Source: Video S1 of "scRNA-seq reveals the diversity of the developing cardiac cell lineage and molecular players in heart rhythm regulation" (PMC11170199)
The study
The authors profile single cells from zebrafish embryonic hearts at 48 and 72 hours post-fertilisation (hpf), choose candidate genes, and disrupt them by injecting Cas9 with three guide RNAs at the one-cell stage. The injected animals are genetically mosaic (F0).

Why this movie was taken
It compares the heartbeat of an atp1b3b CRISPR embryo with a control. atp1b3b encodes a beta subunit of the Na+/K+ ATPase. Two living embryos lie side by side in one greyscale view that appears to be transmitted light, with no visible fluorescent marker. Which embryo is the knockout, and whether the control is uninjected or scrambled-injected, is not marked. Embryos for microscopy were treated with PTU to block pigment. Age, frame interval, playback speed and scale are not given for this movie. The black borders and window buttons suggest a screen recording.

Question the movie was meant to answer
Does disrupting atp1b3b affect the heartbeat, compared with a control embryo?

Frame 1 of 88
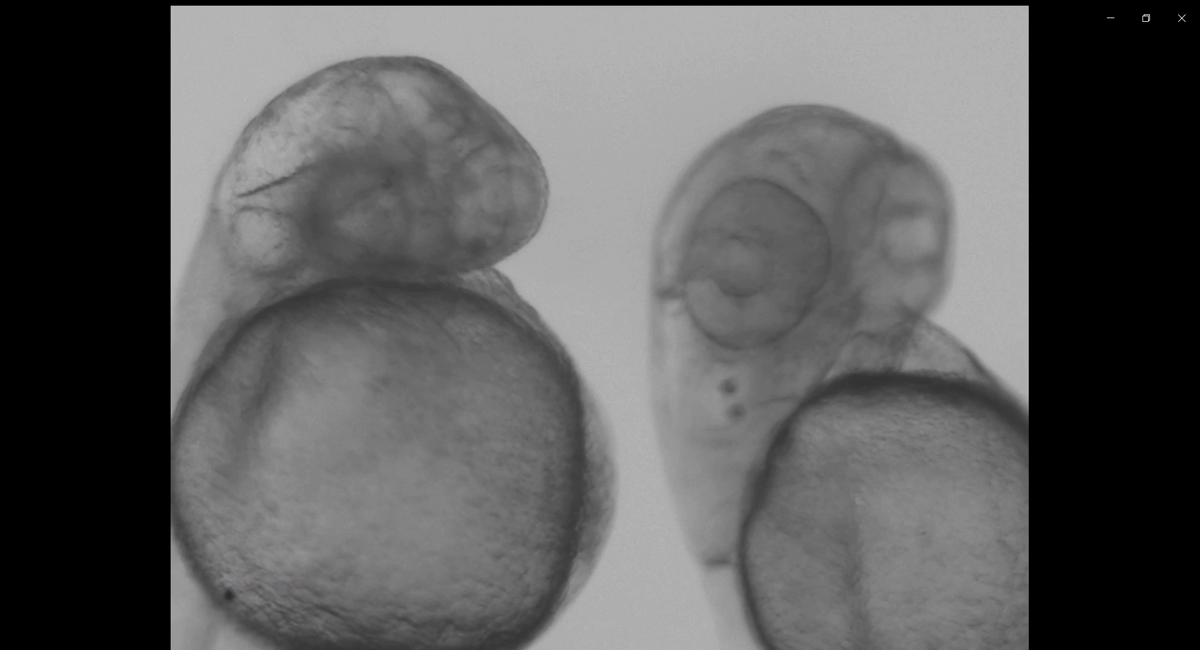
Two zebrafish embryos lie side by side, each with its heart in the pericardial cavity between the underside of the head and the large yolk. At the stages this study profiles, venous blood enters the atrium, passes into the ventricle and leaves through the outflow tract. Pacemaker cells at the venous end start each beat, and the electrical wave spreads from myocyte to myocyte, triggering calcium entry and contraction.

The Na+/K+ ATPase exports three sodium ions for every two potassium ions imported, maintaining the gradients behind the resting potential and calcium removal by Na+/Ca2+ exchange. Its beta subunit helps the pump fold and reach the membrane. Losing Atp1b3b could therefore alter rate, rhythm, conduction or contraction, unless other beta subunits compensate; mosaic editing could also leave many cells functional.

Both embryos have a formed head and a still-large yolk. The embryo with the clearly outlined, unpigmented eye has a translucent pericardial region spanning head to yolk, with faint tissue inside that is probably heart. The other embryo's head sits tightly against its yolk, exposing only a thin strip of probable pericardium. That difference may reflect posture, viewing angle or stage as much as genotype. A single frame cannot show whether either heart is beating, or which embryo is the knockout.

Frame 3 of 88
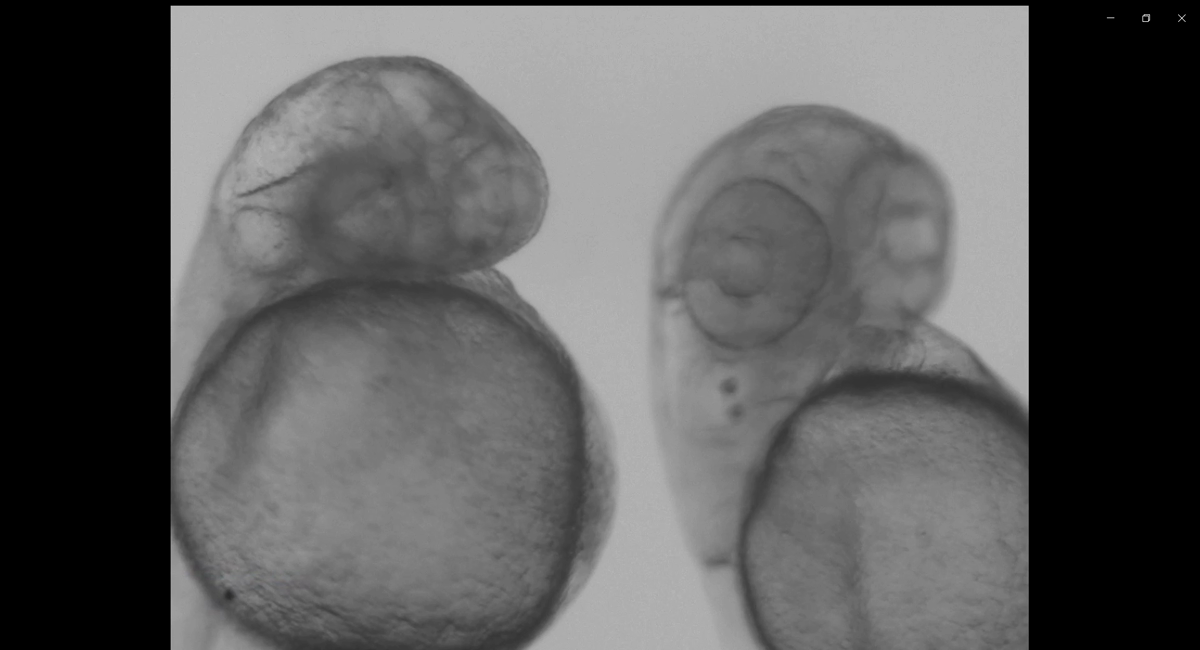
The heart is moving in the embryo with the clearly outlined eye, so at least some of its myocytes are contracting. Over these few frames, its body-side part changes from a pale, rounded profile under a dark cap into a denser mass, while a thin-walled bulge with fine curved edges, probably chamber wall, appears beside it in the pale space toward the front of the pericardial cavity. The eye, the paired otoliths of the ear and the yolk outline hold still, which rules out whole-body movement and supports the earlier reading of this tissue as heart.

Wall shortening, or blood shifting between chambers, could both produce this change; I can't yet tell atrium from ventricle, or contraction from filling. If this is the knockout, its myocytes still keep enough ion gradient to drive movement, though rate and rhythm need several cycles.

The other embryo also has a working circulation: in both animals blood cells stream across the yolk surface, probably venous blood returning to the heart, so both hearts must be pumping or have pumped very recently. Under the other embryo's head, over the front of the yolk, a faint curved edge shifts only slightly, as a heart between contractions might; its exposed pericardial strip shows no clear change.

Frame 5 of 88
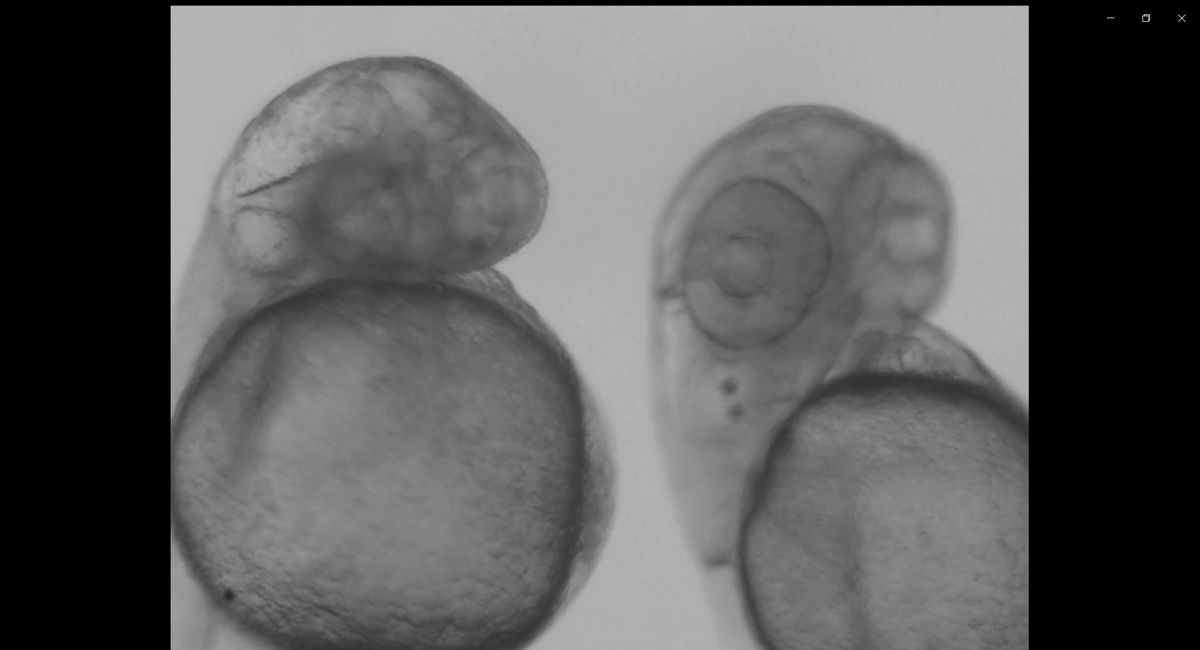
The beating heart, in the embryo with the clearly outlined eye, moves on to another phase of its cycle, and the change differs between its parts. The dense body-side mass narrows into an arched, walled profile and reaches its darkest, while the thin-walled bulge toward the front creases into fine folds and the tissue at the front corner, against the yolk, begins to darken. The simplest reading is that myocytes around the dense part are starting to shorten around the blood they hold, while the neighbouring front part relaxes and refills. That would fit two chambers working out of phase, as conduction delay between atrium and ventricle normally ensures, but a twisting heart passing through the focal plane could look similar.

This is still less than a clearly repeated beat, so rate and rhythm remain open. In the other embryo, tissue lying over the front of the yolk just under the head changes only gradually, while blood cells keep streaming over its yolk, so its circulation is running even though no sharp contraction falls in these frames.

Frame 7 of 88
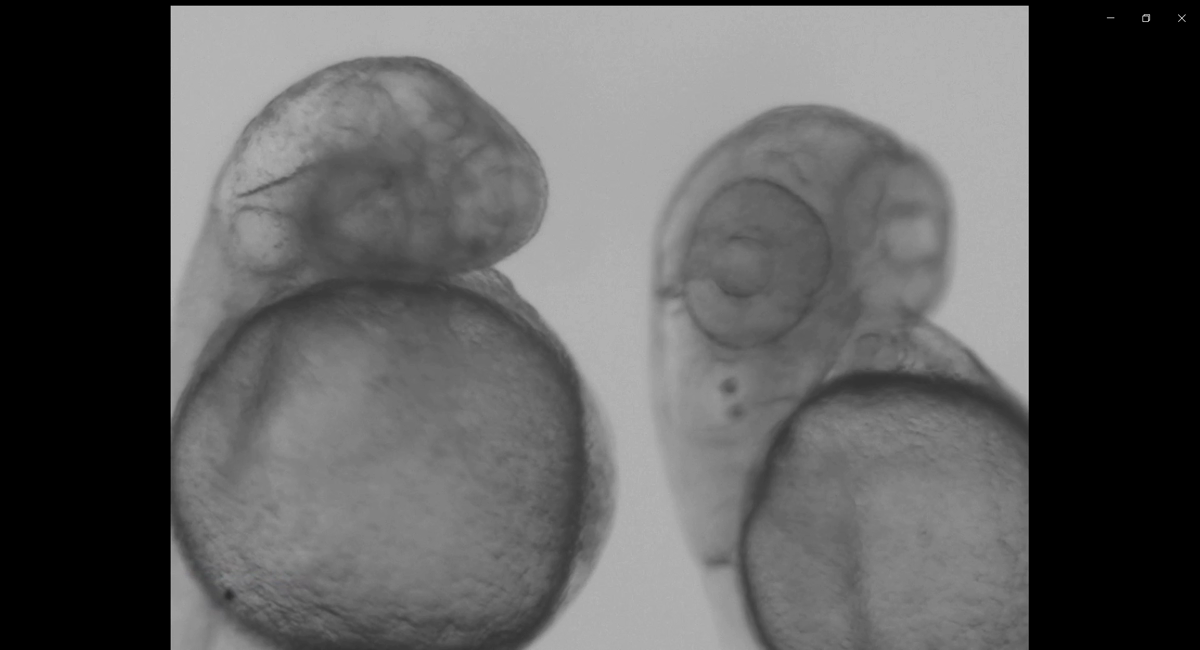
The heart in the embryo with the clearly outlined eye passes into what looks like the opposite phase of its beat, strengthening the idea of two compartments working out of phase. The dense arched body-side part clears into a paler, rounded, thin-walled profile, while the region toward the front of the pericardial cavity, beyond a cluster of narrow curved folds, is dark and stays spread over the yolk edge. Probably the body-side myocytes have shortened and driven out light-absorbing red cells while the front compartment holds or gathers blood.

The front compartment has not drawn back yet, so it is more likely filling than contracting. Blood cells crossing this embryo's yolk run toward that same front edge, which would suit a venous, atrial position; thinning or twisting walls could still imitate emptying, so chamber identity stays open. When the myocytes relax, the sarcoplasmic reticulum takes calcium back up and Na+/Ca2+ exchange exports the rest, using the sodium gradient kept by the Na+/K+ ATPase.

The other embryo's heart region still changes slowly: tissue over the front of its yolk gradually darkens, probably with blood collecting before a contraction, so the two heartbeats can't yet be compared.

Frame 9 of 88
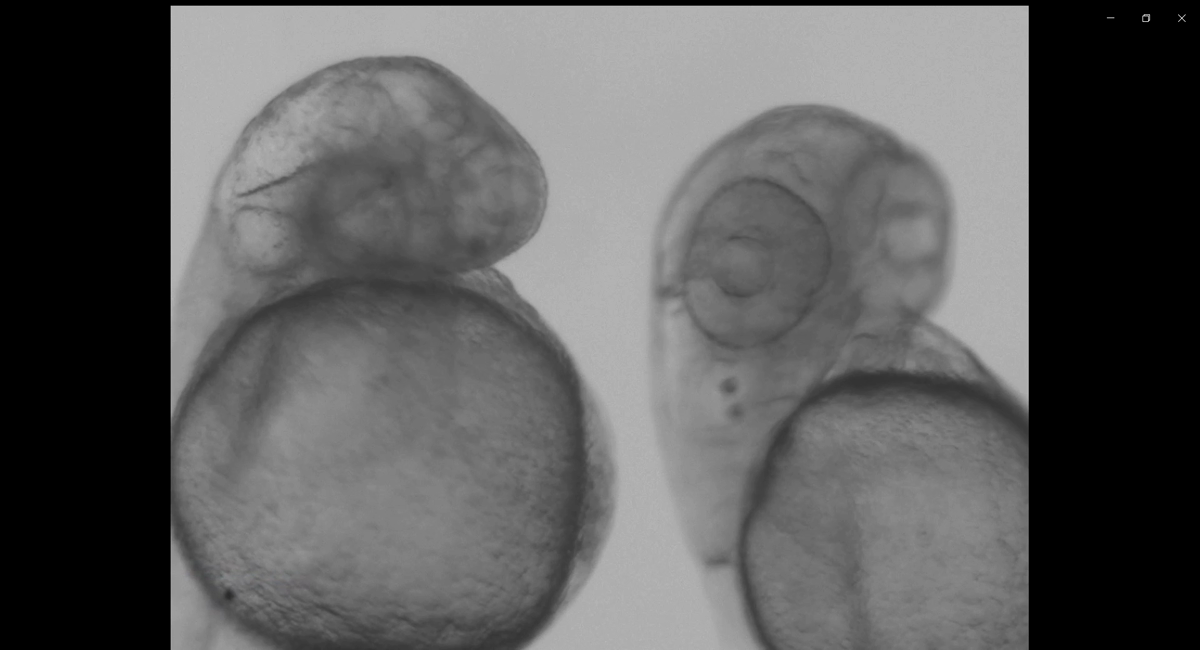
The heart in the embryo with the clearly outlined eye reaches the end of this phase: its body-side part stays pale and rounded under a short dark upper edge, probably still emptied of red cells, while the front compartment remains dark until it just begins to pale and draw back from the front corner of the pericardial cavity. Denser tissue gathers between the two, toward the head. Probably the front compartment's myocytes are starting to shorten and will pass on the blood they hold, though the direction of flow is inferred from the changing density rather than from cells followed through the heart.

The other embryo's heart now contracts too. After its long quiet spell, the dark tissue over the front of the yolk pales within about a frame and a chamber edge swings outward beneath the head, an abrupt change that suggests blood being expelled from the part nearest the yolk. The earlier stillness was therefore the interval between contractions, neither arrest nor a wholly hidden heart. To contract again, its myocytes will have to clear their calcium and recover excitability; one contraction gives no rate yet.

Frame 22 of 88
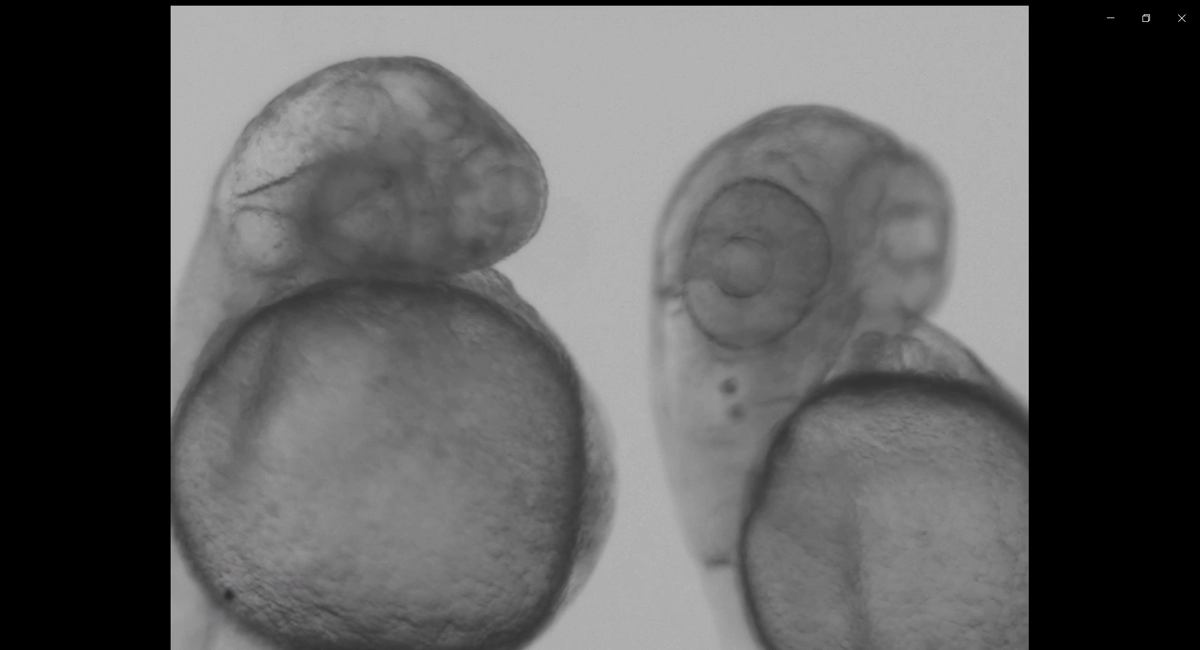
The heart in the embryo with the clearly outlined eye keeps beating through a repeatable cycle, so its pacemaker and myocytes recover excitability and contract again rather than twitching once. The front compartment draws back and exposes pale pericardial fluid, the body-side part turns from pale and rounded to broad and dense within a frame or two, and it then narrows into a dense arch as a thin-walled bulge refills the front. This order recurs about eight to nine frames later, so I can now count a full beat. It supports coordinated conduction between two compartments, though without the true frame interval it gives no rate in beats per minute.

The other embryo's heart is slower. Over the same interval its contraction runs for about six frames, with a pale area opening beneath the head between dark, moving edges, and then it settles into a quiet spell lasting to the end. The outlined-eye heart has withdrawn its front compartment twice in the time the other has contracted once. The frames are shared, so playback speed cannot explain the difference. Slower pacemaker firing is one explanation; blocked conduction or an occasional pause can't be excluded from a single beat.

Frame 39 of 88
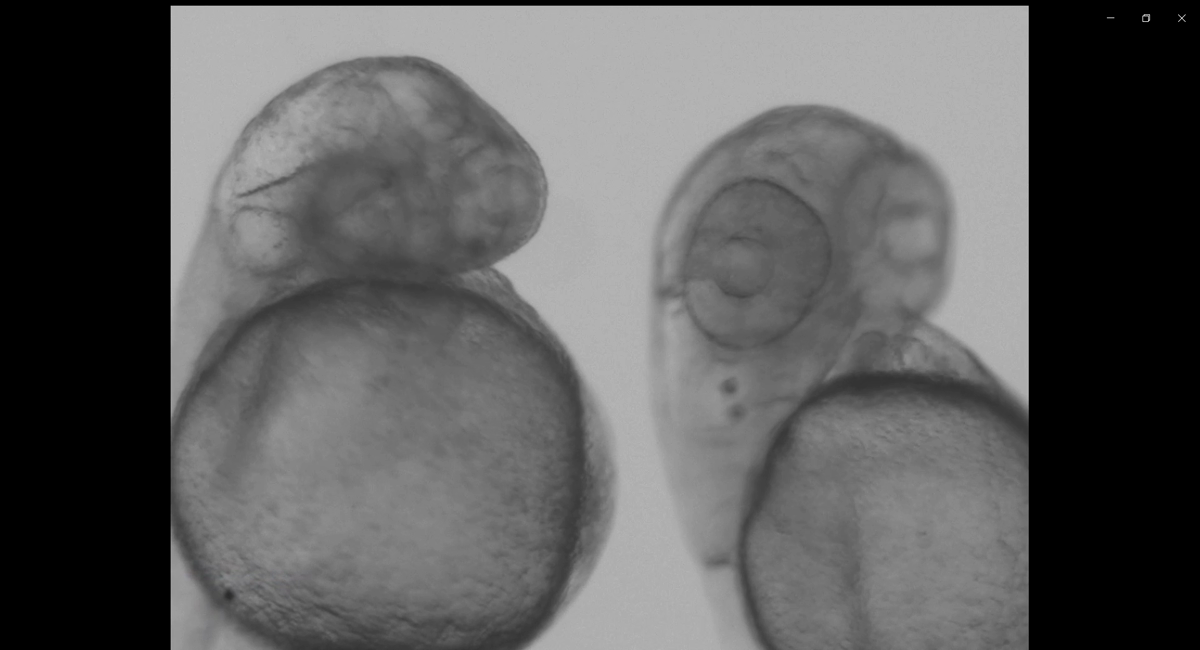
Both hearts now beat repeatedly, at clearly different rates. In the embryo with the clearly outlined eye a cycle still takes about eight to nine frames, in unchanged order. The other heart contracts soon after the start of this interval and again about 14 frames later, so it completes one cycle while the first completes nearly two, a rate roughly 40% lower. The two animals share the field, frame interval and bath, so playback speed or a difference in temperature is an unlikely cause.

The slow heart does not simply move sluggishly. Its contraction is brisk, and between contractions it shows a long, quiet interval in which the compartment over the yolk gradually darkens, probably with returning blood. That points to a pacemaker that fires less often. The compartment near the yolk and the part beneath the head each move once per slow cycle, so I see no sign that one chamber beats twice for each beat of the other.

Reduced Na+/K+ pumping in pacemaker cells could slow their return to threshold, but this is a guess while genotype is unmarked. Both animals still drive blood over the yolk, so the slower rate keeps the circulation going.

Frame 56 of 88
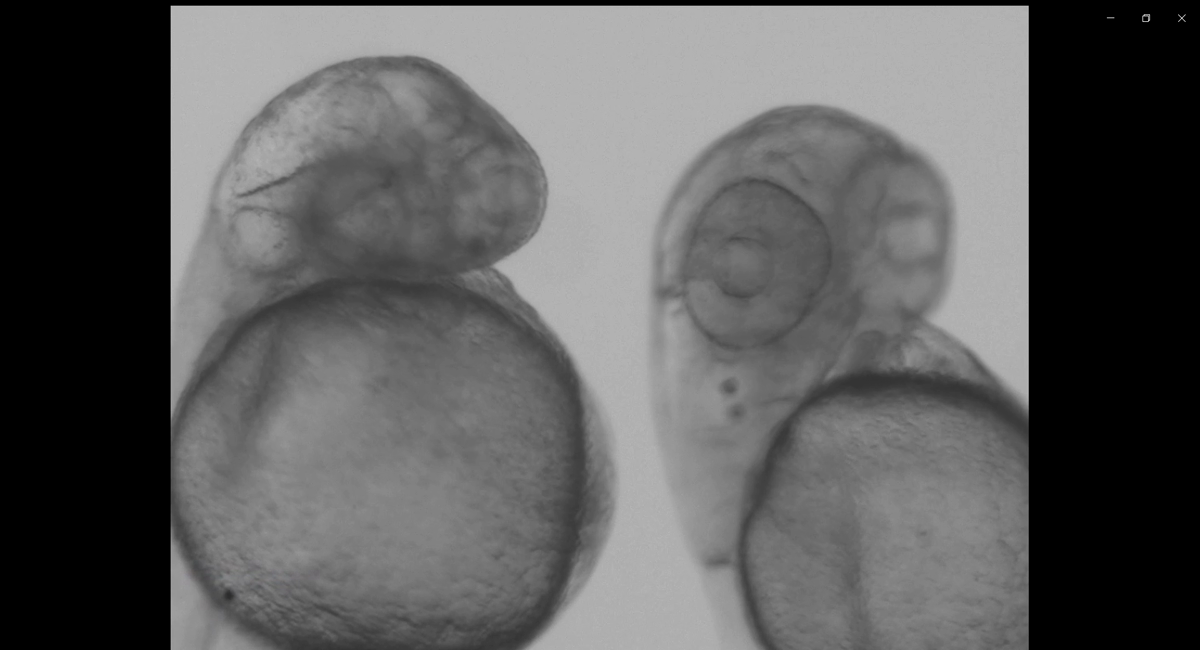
Both hearts are in a steady state, and the difference in rate persists. In the embryo with the clearly outlined eye the arch-and-folds profile at the end closely matches the one seen 17 frames, or two beats, earlier. The other heart finishes one contraction, rests for about eight frames, and contracts again about 14 frames after the last.

In neither heart does the range of movement visibly shrink, and the faster heart's pericardial outline only pulses slightly with each beat. The myocytes therefore show no sign of progressive calcium overload or failing relaxation, which strong loss of pump activity could cause. The slow heart's contraction lasts nearly as many frames as before and the extra time falls in its quiet phase, so the change is probably in how often the pacemaker fires rather than in the speed of each contraction.

In the faster heart no long motionless pause separates the phases, so one region's activity hands over smoothly to the next, as intact conduction between chambers would allow. Too coarse a frame rate could hide a brief delay. If the slower embryo is the knockout, this is the direction of effect expected from weaker pumping, but the movie does not label it.

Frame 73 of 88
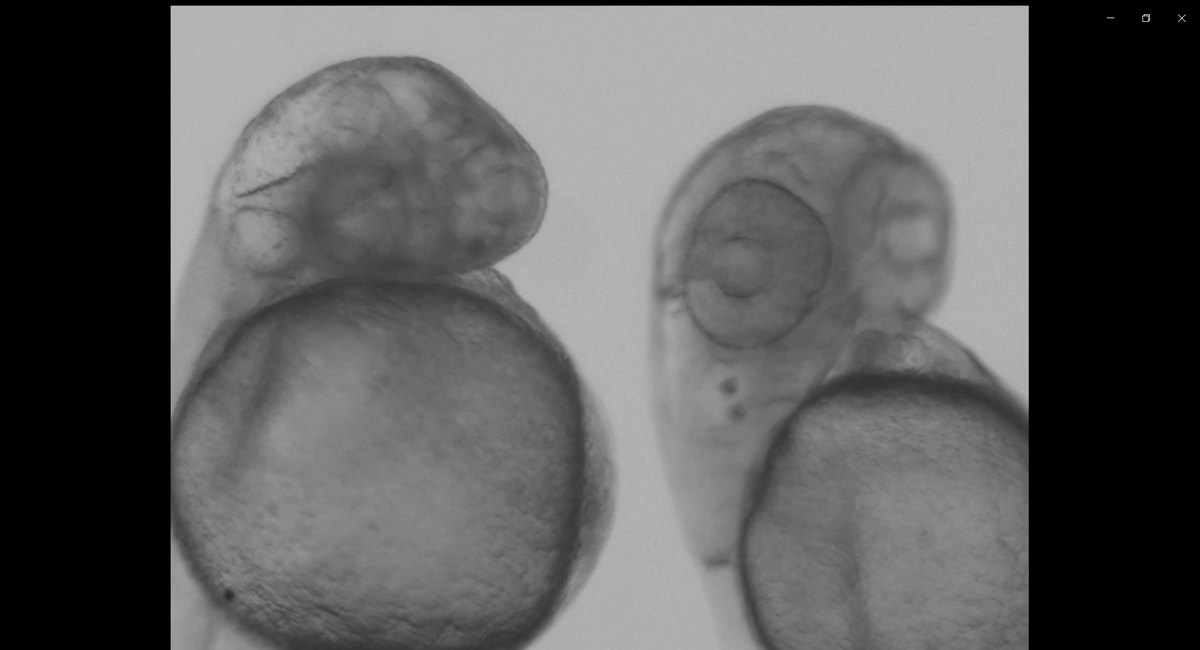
Both hearts hold their separate rhythms. In the embryo with the clearly outlined eye the arch-and-folds profile returns after 17 frames, or two beats, while the other heart rests, then contracts once, about 14 frames after its previous contraction.

The latest cycle of the faster heart makes its front compartment clearer. It stays dark and spread over the yolk edge for most of the beat, then draws back within a frame or two and exposes pale pericardial fluid; at once the body-side part turns dense. As that part narrows into an arch, a rounded, thin-walled bulge returns beside it and creases into folds, and the front corner darkens again. This fits a thin front compartment, probably atrium because blood cells crossing the yolk run toward it, emptying into the body-side compartment and then refilling from the veins. The opposite order, with a body-side atrium filling as a front ventricle ejects, would give a similar alternation, and a wall swinging through focus remains possible.

In the slow heart, too, gradual darkening over the yolk ends in a sudden paling, so filling before contraction is preserved, only with a longer wait.

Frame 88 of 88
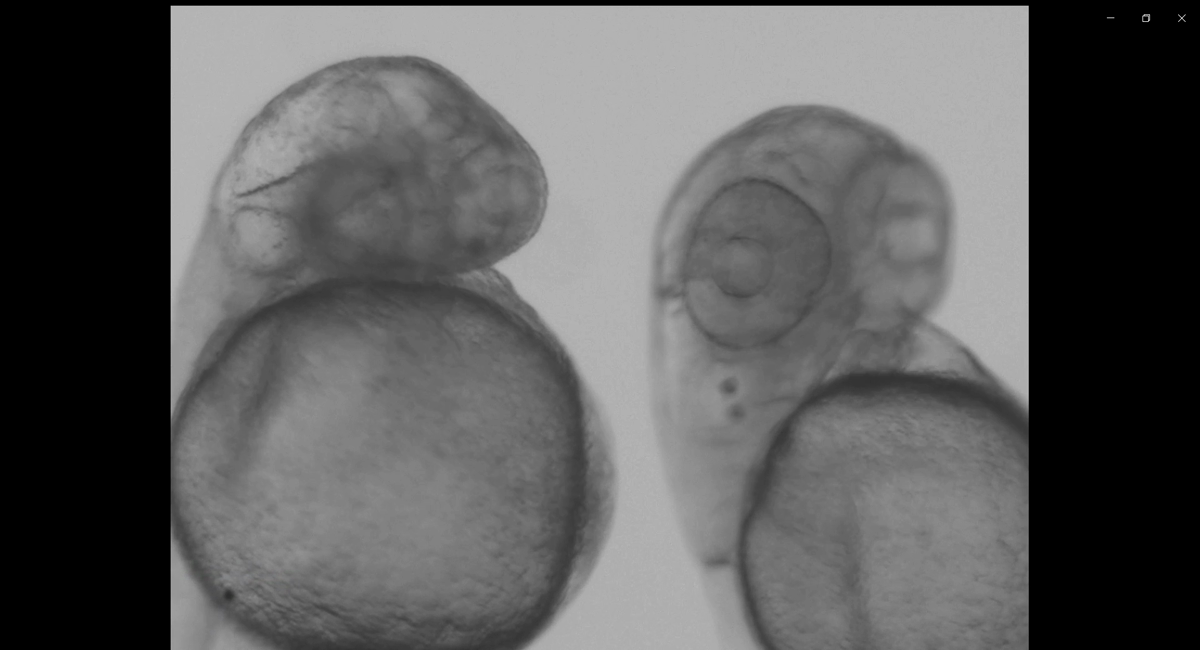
Both hearts end the movie beating at the rates they kept before. The faster heart, in the embryo with the clearly outlined eye, finishes as its front compartment has just drawn back and its body-side part is beginning to darken, because 15 frames falls short of two of its beats. Earlier in this interval the body-side part narrowed from a broad mass to a dense arch within about two frames as the thin-walled neighbour bulged and creased, and then paled and rounded. The slower heart rests, contracts once more about 14 frames after its last contraction, and returns to its quiet phase.

Over the whole movie the slower heart contracts six times, about every 14.4 frames, against about every 8.6 frames in the faster one, so its rate is about 40% lower. Both intervals vary by no more than about a frame, so the slow heart is regular, without visible dropped beats or weakening; blood still streams over both yolks and neither pericardium visibly swells.

This is a slow but working rhythm, which fits a change in pacemaker rate better than failing contraction. Genotypes are unmarked, so I can say that the two embryos differ, but not from the frames alone that atp1b3b disruption caused it.

